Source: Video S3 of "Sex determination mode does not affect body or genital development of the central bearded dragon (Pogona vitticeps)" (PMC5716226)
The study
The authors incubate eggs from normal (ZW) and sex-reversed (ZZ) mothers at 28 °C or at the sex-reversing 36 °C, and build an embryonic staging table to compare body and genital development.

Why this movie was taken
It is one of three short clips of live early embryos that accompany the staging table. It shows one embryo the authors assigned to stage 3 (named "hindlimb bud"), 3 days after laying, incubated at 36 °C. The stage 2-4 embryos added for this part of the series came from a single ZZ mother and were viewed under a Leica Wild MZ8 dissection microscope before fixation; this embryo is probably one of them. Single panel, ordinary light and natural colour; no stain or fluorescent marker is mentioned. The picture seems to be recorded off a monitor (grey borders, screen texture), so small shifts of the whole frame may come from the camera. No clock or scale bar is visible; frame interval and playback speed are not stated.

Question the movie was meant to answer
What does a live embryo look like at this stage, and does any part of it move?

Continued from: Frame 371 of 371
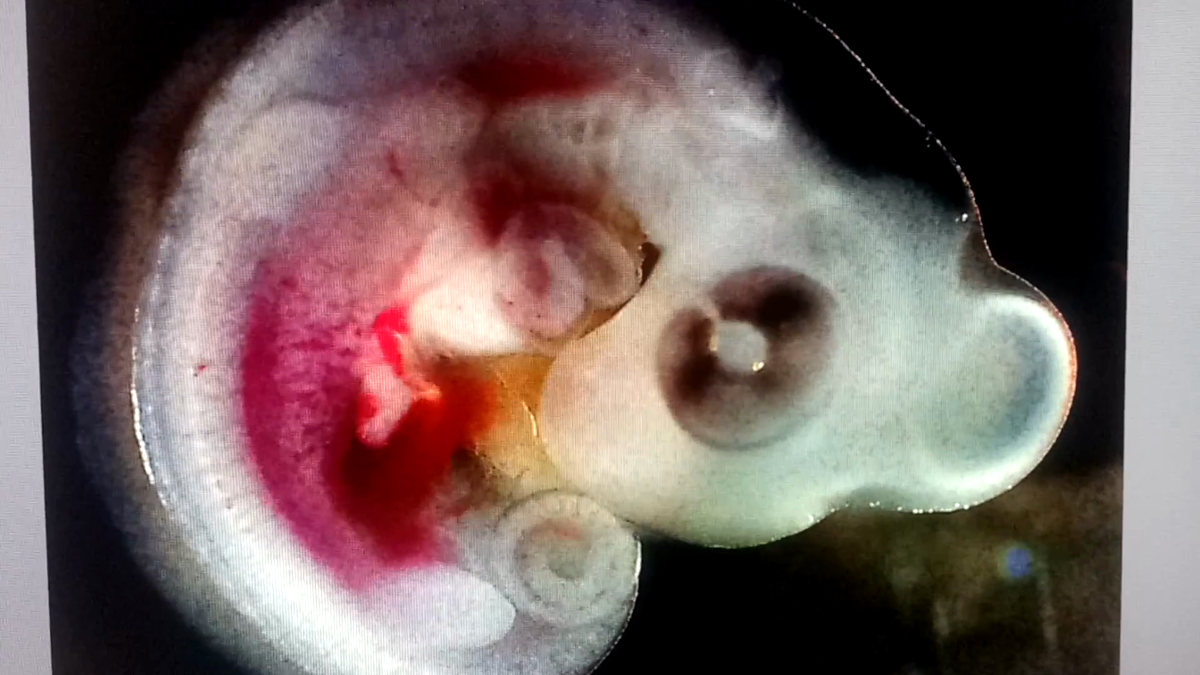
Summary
The embryonic heart beats regularly throughout, and its chambers can be told apart by the order in which they hold blood. Without a clock, I give times as frames. The belly-side lobe, probably the ventricle, fills slowly, then contracts within about six frames at 53, 144, 233 and 323, close to 90 frames apart. Each time the jaw-side lobe, probably the outflow tract, darkens with ejected blood, bulges, then clears and draws in. The blood-rich dorsal chamber, probably the atrium, pales briefly about every 45 frames (42, 88, 132, 177, 222, 267, 313, 360). Every second atrial beat is followed 10 to 12 frames later by the ventricle; the others arrive while it is still contracted, just before it refills. A vessel in the neck, probably a vein, pales after each ventricular contraction and refills before the next.

Around the heart, the domed midbrain, pigmenting eye, somites, limb buds and coiled tail keep their shapes. They mark an embryo well into organ formation, with no visible growth during the clip.

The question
The movie answers this well. A live stage 3 embryo has a thin-walled midbrain dome, a partly pigmented eye, a translucent heart, segmented somites, rounded limb buds and a coiled tail, all readable in frame 1. The heart moves, with four complete ventricular contractions and eight atrial ones, and blood moves with it in one neck vessel. No limb, tail or trunk twitch appears; other displacement follows the whole picture. A short clip could miss rare twitches, and flow in the trunk and umbilical vessels was not resolved. The rate per minute stays unknown because the frame interval is not stated.

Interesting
The ventricle answers only every second atrial beat. In the paper's stage 2 clip the two chambers beat one to one, both at about 47 frames, so the atrial interval is similar if both clips share a frame rate and only the ventricle's response differs. The ventricle may stay contracted and unresponsive too long, perhaps from cooling, low oxygen or handling after opening the egg, or its atrioventricular canal may conduct poorly. I am fairly confident of the pattern and unsure of the cause. Optical mapping of voltage or calcium while the embryo is warmed back to 36 °C would show whether the skipped beats are blocked and whether one-to-one beating returns.

The heart's pale curved band stays in place through every cycle. It may be the fold between ventricle and outflow tract, known from early squamate hearts (PMC3673951), or cardiac jelly. Confidence is low to moderate. Alcian blue staining of sections would show matrix, and a muscle marker would show a fold.

The eye has a pale gap in its pigment ring, on the side toward the jaw, in the same place in every frame. It could be the optic fissure, not yet closed or pigmented. I am moderately sure, since uneven lighting could mimic it. Serial sections, or Pax2 staining of fissure cells, across stages would test this.

